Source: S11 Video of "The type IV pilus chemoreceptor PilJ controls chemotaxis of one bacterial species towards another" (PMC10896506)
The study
The authors delete or alter parts of the Pil-Chp system, a putative chemosensory pathway linked to type IV pili, in Pseudomonas aeruginosa. They film single cells on a surface, alone or with Staphylococcus aureus, to study pilus-based (twitching) movement in relation to S. aureus secreted signals.

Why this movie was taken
It is a control for flagella. The P. aeruginosa (PA14) lacks pilK, which encodes the predicted methyltransferase for the receptor PilJ, and flgK, the flagellar hook gene, so it cannot use flagella. It is mixed with wild-type S. aureus (cocci) under an agarose pad. Single panel, phase contrast, 100x oil objective, no fluorescent marker; bacteria look dark. Output frames are 40 s apart. The printed clock runs from 2:00:00 to 5:00:00 (read as h:min:s). The caption instead gives 2.5 h starting three hours after inoculation, so the match to this caption and genotype is not fully certain. Scale bar 10 µm.

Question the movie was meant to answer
Without flagella, how do the pilK mutant cells grow, arrange themselves and move over time, and does their position change relative to S. aureus?

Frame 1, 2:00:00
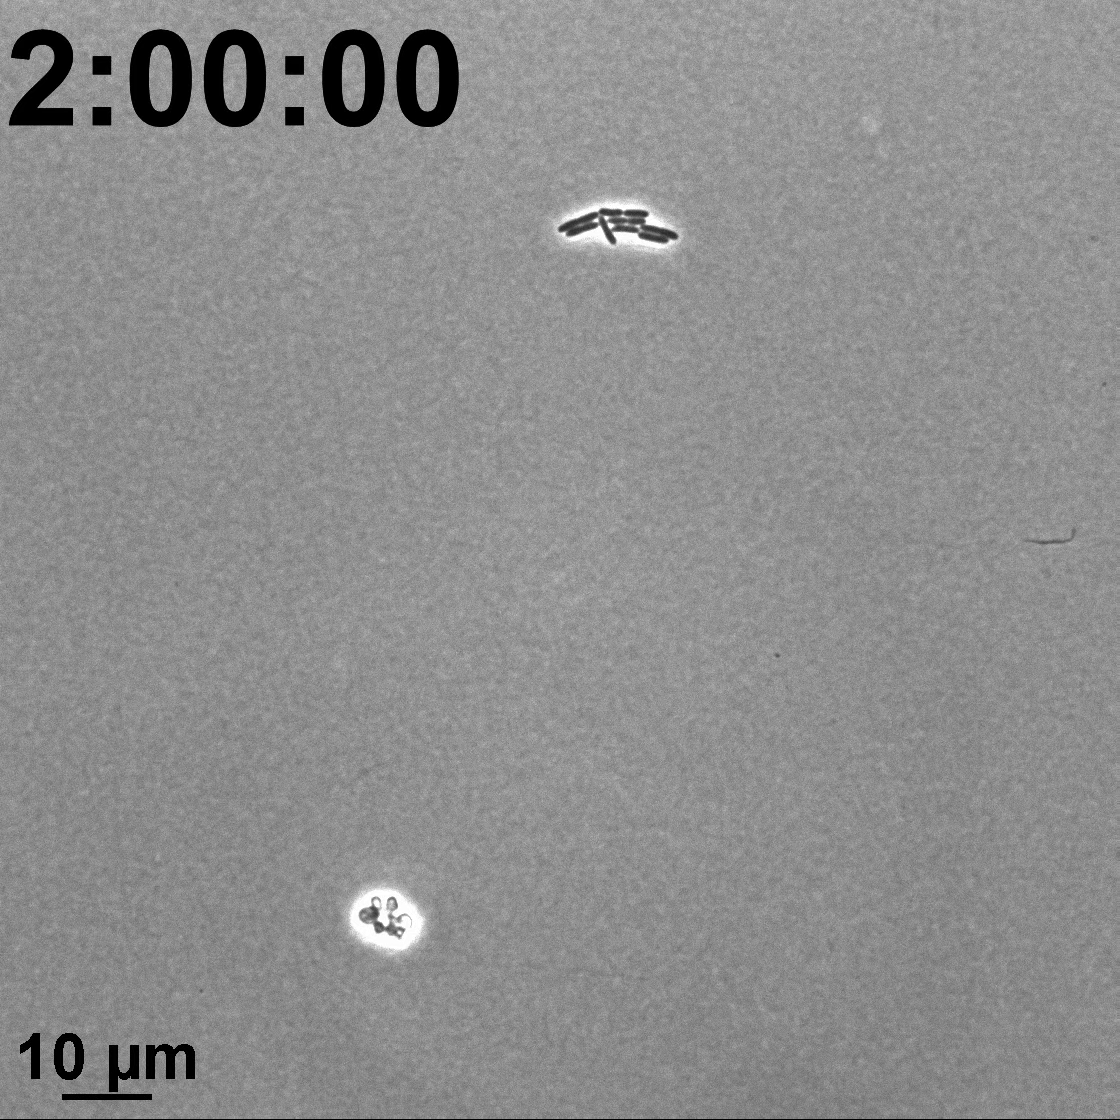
Two species share a thin layer under agarose: rod-shaped *P. aeruginosa* and the coccus *S. aureus*. *P. aeruginosa* crosses surfaces by twitching, in which type IV pili extend from a pole, attach and retract, pulling the cell along. The Pil-Chp pathway regulates pilus activity through the receptor PilJ. PilK is predicted to methylate PilJ, which in other chemosensory systems tunes receptor sensitivity and allows adaptation. With *pilK* deleted, adaptation may be faulty; with *flgK* also gone, the cells cannot swim, so any active travel should depend on pili. The test is whether the rods leave their group and whether they head toward *S. aureus*, whose secreted signals could reach them by diffusion.

At 2:00:00 the rods, about nine or ten, form one compact raft roughly 13 µm long, probably the descendants of one or a few founders. Most lie side by side or end to end, as expected when growing rods divide and stay in contact; one sits steeply across the others, perhaps buckled by growth. No rod is alone. The *S. aureus* cluster lies about 80 µm away, its cocci uneven in contrast: some dark, others pale, possibly damaged or out of focus. The species are not touching, and one frame cannot show whether the pili are active.

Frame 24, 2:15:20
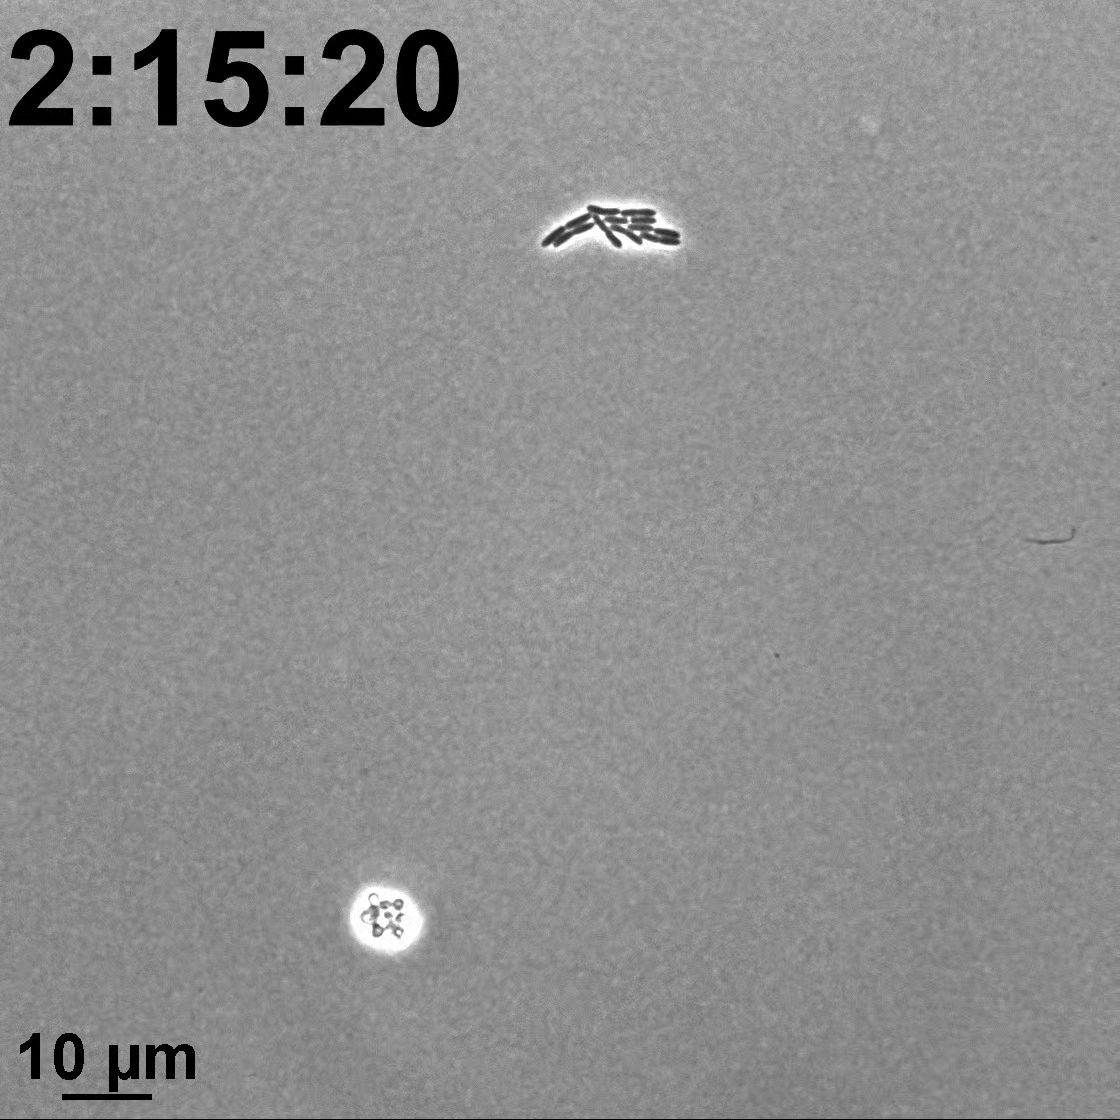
The rods are growing, and their elongation is stretching and bending the raft while it stays in place. Over about 15 minutes its span rises from roughly 13 to 15 µm, mostly because the end nearer *S. aureus* creeps outward by about 2 µm, while the opposite end hardly shifts. That arm also tilts, deepening the bend at the steep rod, and more rods on the other side now lie obliquely. Rods lengthening while still pressed or stuck together would probably force neighbours to slide and pivot like this. The creep is gradual and far slower than typical twitching, so growth explains it without pilus pulling, though weak pilus activity cannot be excluded. No rod has left, so the slight extension is not evidence of attraction.

The *S. aureus* cluster stays the same size, but several dark cocci have become pale or ring-like. They may be losing dense contents, or shifting in height or focus; no rod has touched them.

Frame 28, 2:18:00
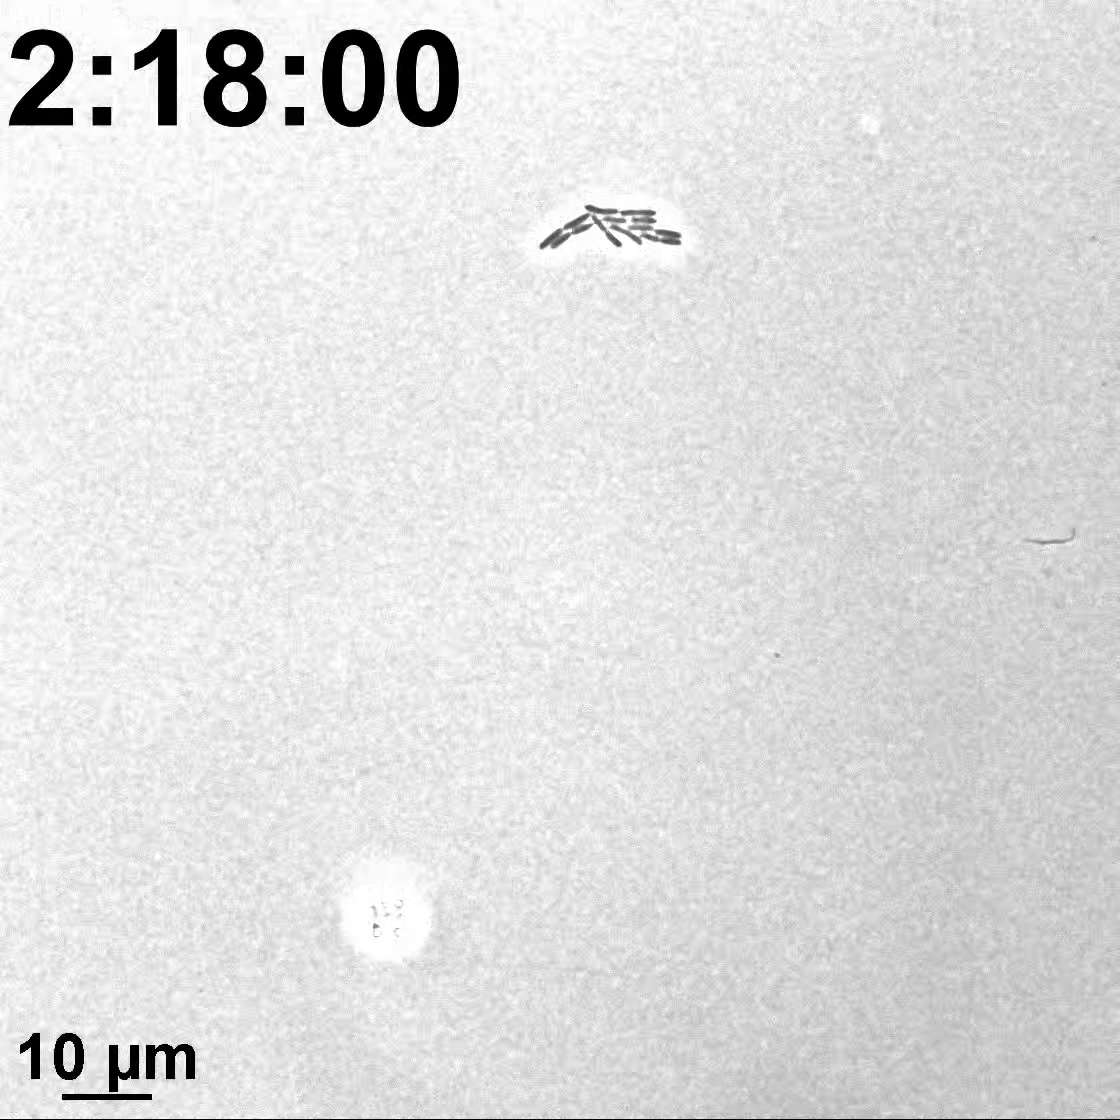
The *P. aeruginosa* rods are still held in one raft, changing at most by slow growth. Over these 2 min 40 s, every rod keeps its neighbours and its angle, and the steep rod still sits at the bend. The tip nearer *S. aureus* may have crept outward by a few tenths of a micrometre. That is close to the measurement limit but matches the earlier pace of about 2 µm in 15 minutes, as expected if elongating rods push the arm outward. Twitching *P. aeruginosa* typically cover micrometres within a minute, often in jerks, so a pilus-driven departure would probably have shown by now. None does, though the pili could be present and either idle or pulling too weakly to break cell contacts.

The *S. aureus* cocci have not suddenly lysed: they look unchanged through 2:17:20, and their fading at 2:18:00 comes with a brightening of the whole image. That frame therefore cannot reveal their condition, or whether clearer gaps between rods mark new divisions.

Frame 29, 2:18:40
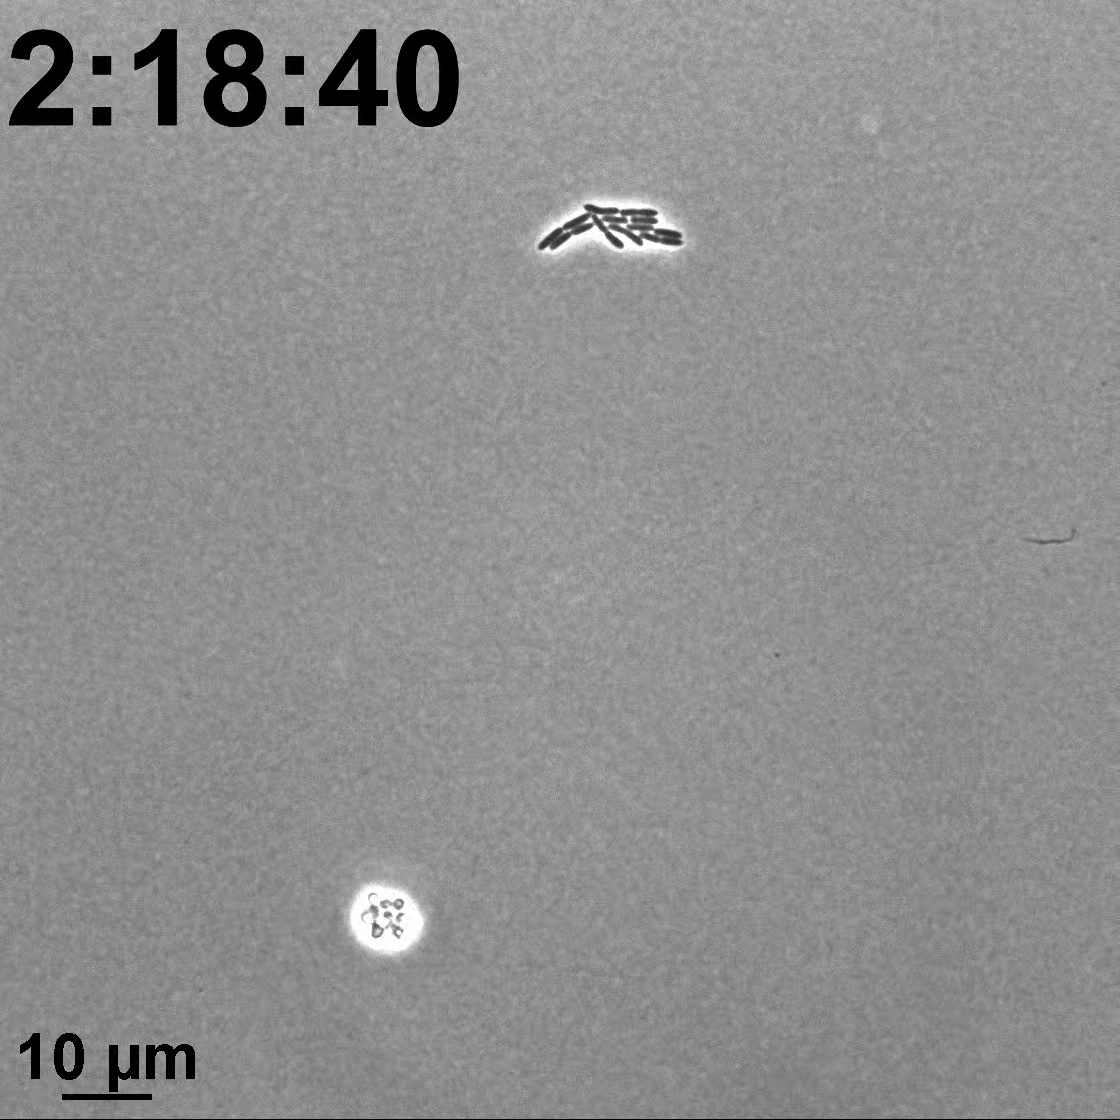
The *P. aeruginosa* raft did not visibly change over these 40 seconds: each rod keeps its place, angle and neighbours, and neither end advances measurably. Growth at the earlier pace would move the arm only about 0.1 µm in this time, too little to resolve, so the stillness does not mean growth has stopped. It does again show no pilus-driven jerk or departure, though so short an interval says little about whether the pili can work.

The *S. aureus* cocci reappear in their former cluster as the illumination returns to normal, which confirms that their fading at 2:18:00 was not lysis. Several still have pale centres and dark rims, so the uneven contrast noted earlier persists; damaged cells or cells slightly out of the focal plane both remain possible. The gap between the species is unchanged, giving no sign of movement toward *S. aureus*.

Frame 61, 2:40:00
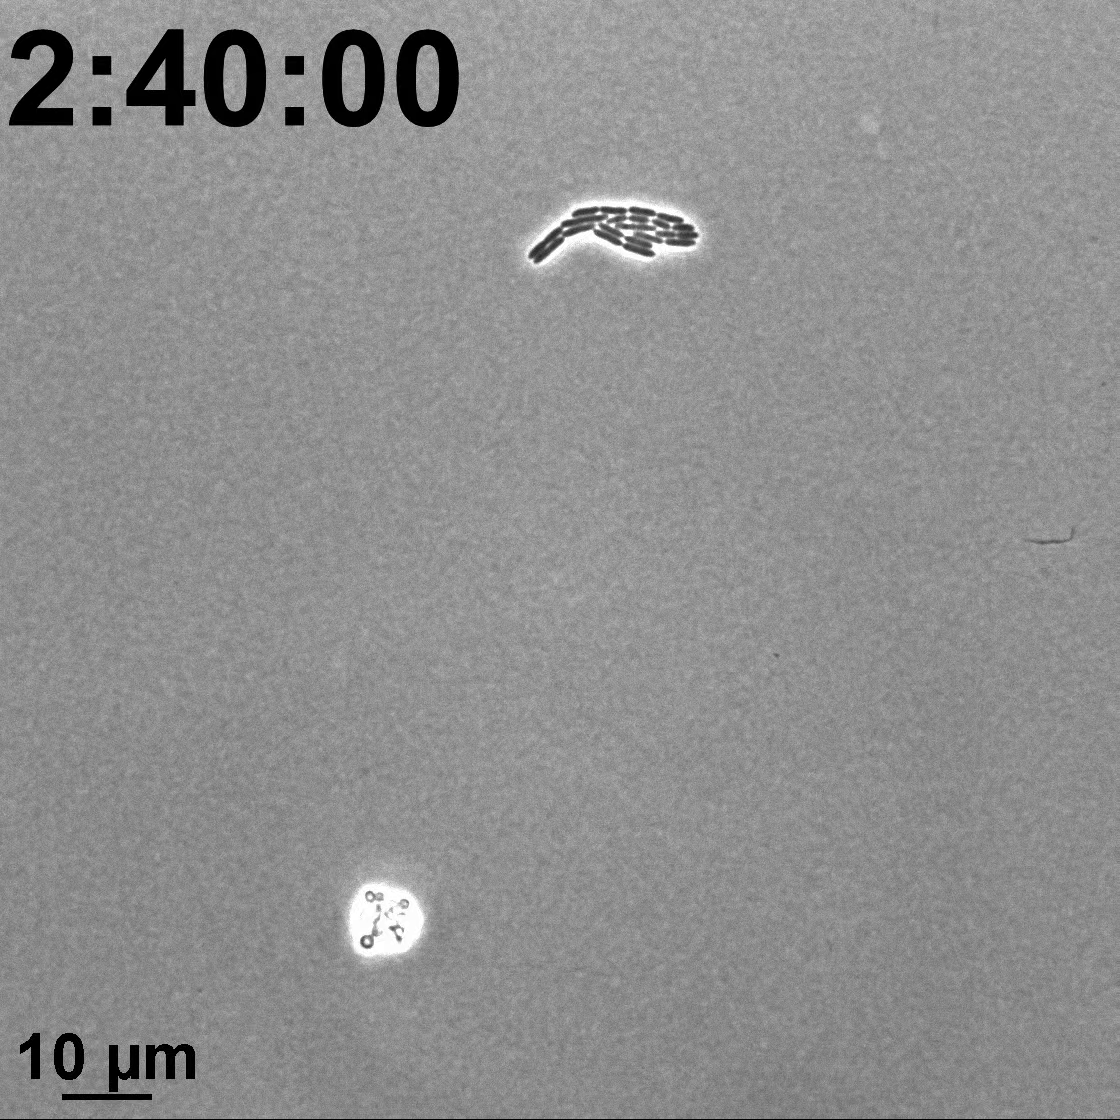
The *P. aeruginosa* rods keep growing as one raft, and a division at the bend lets stored strain out. The steep rod, already pinched at mid-length, folds there from about 2:21 as its outer half swings flatter, and splits into two daughters. Between 2:24:40 and 2:25:20 both snap down beside the neighbouring rod, while the inner row of the arm nearer *S. aureus* slides about half a micrometre back toward the bend. In *E. coli*, daughters that adhere most strongly at their old poles push against each other, buckle and reposition rapidly; PA14 adhesion is also polar (PMC5856753). That probably explains the snap, though a brief pilus pull could contribute.

Over 21 minutes the span rises from about 16 to 19 µm, and more short rods, probably new daughters, pack the broad side. The arm nearer *S. aureus* advances about 2 µm, but the opposite end also moves nearly 2 µm, away from the cocci. This weakens any reading of the earlier one-sided creep as attraction. No rod leaves the raft.

The *S. aureus* cluster lengthens slightly as one rim coccus moves outward and swells into a clear ring. Other cocci pale or vanish; they may be damaged or shifting in height. *P. aeruginosa* is known to secrete anti-staphylococcal factors, but nothing here shows they are acting.

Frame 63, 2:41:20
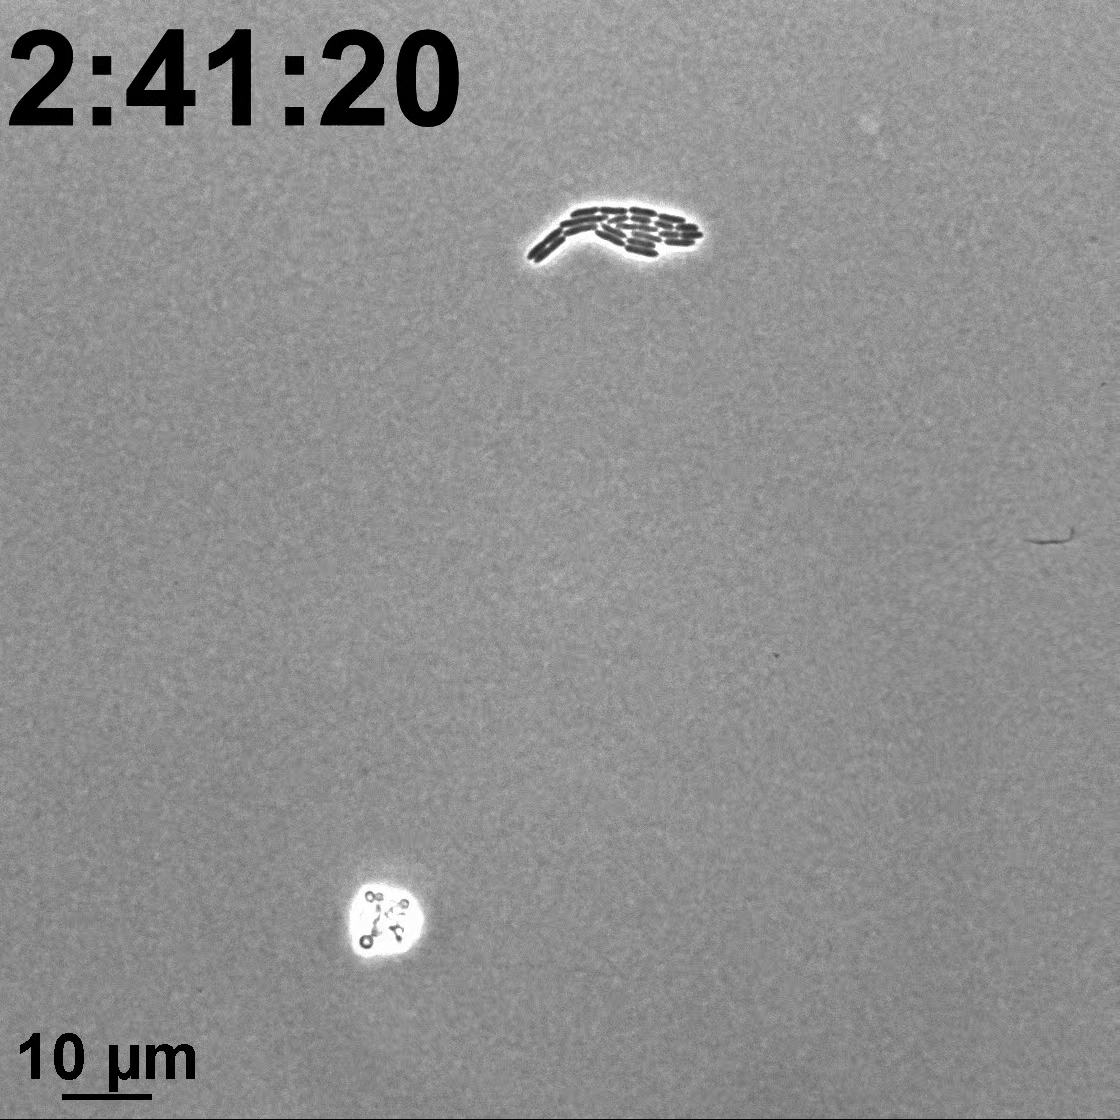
The *P. aeruginosa* raft is still expanding, with small slides between rods that growth can explain. Over 80 seconds the end farther from *S. aureus* advances roughly half a micrometre, and one rod there now projects slightly beyond its neighbours. An oblique rod on the raft's lower flank also lies a little flatter, while the arm nearer the cocci hardly moves.

This is faster than the recent average for that end, but rods growing end to end add up their elongation, and a row this long doubling about every half hour could gain that much. Pressure stored between crowded cells may also be released in small slips. A weak pilus pull is possible, though no rod jerks free or separates, and the advance is away from *S. aureus*, so it gives no support for attraction.

The *S. aureus* cluster neither grows nor rearranges. Its ring-like cocci persist, making a momentary change in focus less likely, but their viability remains unknown.

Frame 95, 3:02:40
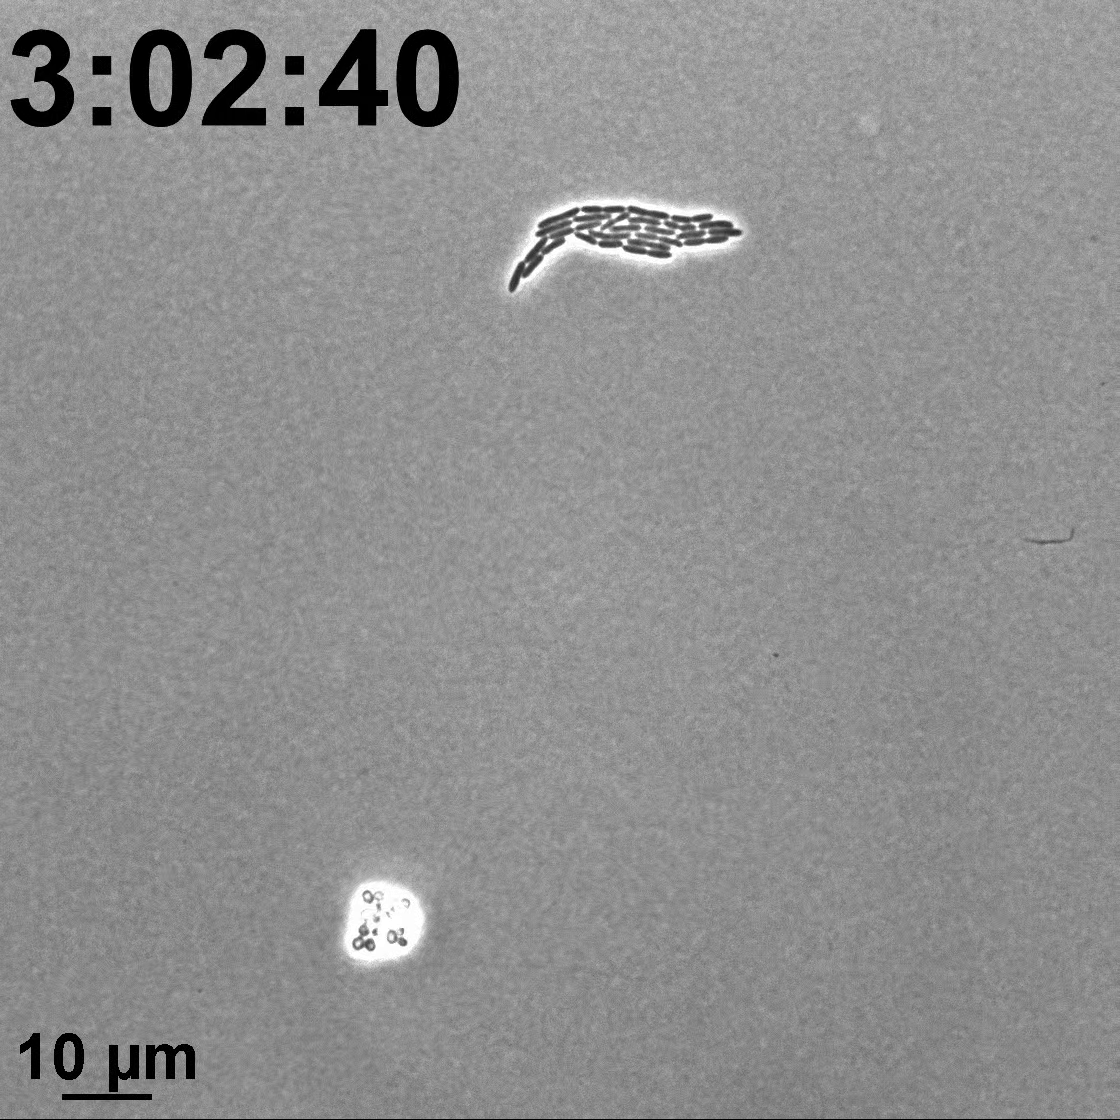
The *P. aeruginosa* rods keep growing and dividing, and the raft is lengthening faster as more elongating cells add to the push. Over 21 minutes its span rises from about 19 to 26 µm, with more rods packed along it. Both ends advance about 4 µm, one toward *S. aureus* and one away, so this is still expansion rather than directed travel.

The arm nearer the cocci steepens gradually, and its side-by-side rods slide into a stagger until one leads at the tip, still touching its neighbour. Its steady pace, about 0.2 µm per minute, fits growth pressure on rods held by lateral contact. The rest of the raft yields less evenly: near 2:54:40, 2:58:00 and 3:00:00, rows on the lower flank or at the far end slip by a few tenths of a micrometre within 40 seconds. Compression building until contacts give way probably explains these steps; weak pilus pulling is possible.

In the *S. aureus* cluster, a large ring-like rim coccus becomes a joined pair between 2:44:40 and 2:45:20, and the pair persists. *S. aureus* daughters are known to crack apart in milliseconds and stay joined at a hinge (PMC4999543), which fits so sudden a change. Division is therefore the best reading, so at least some cocci are alive.

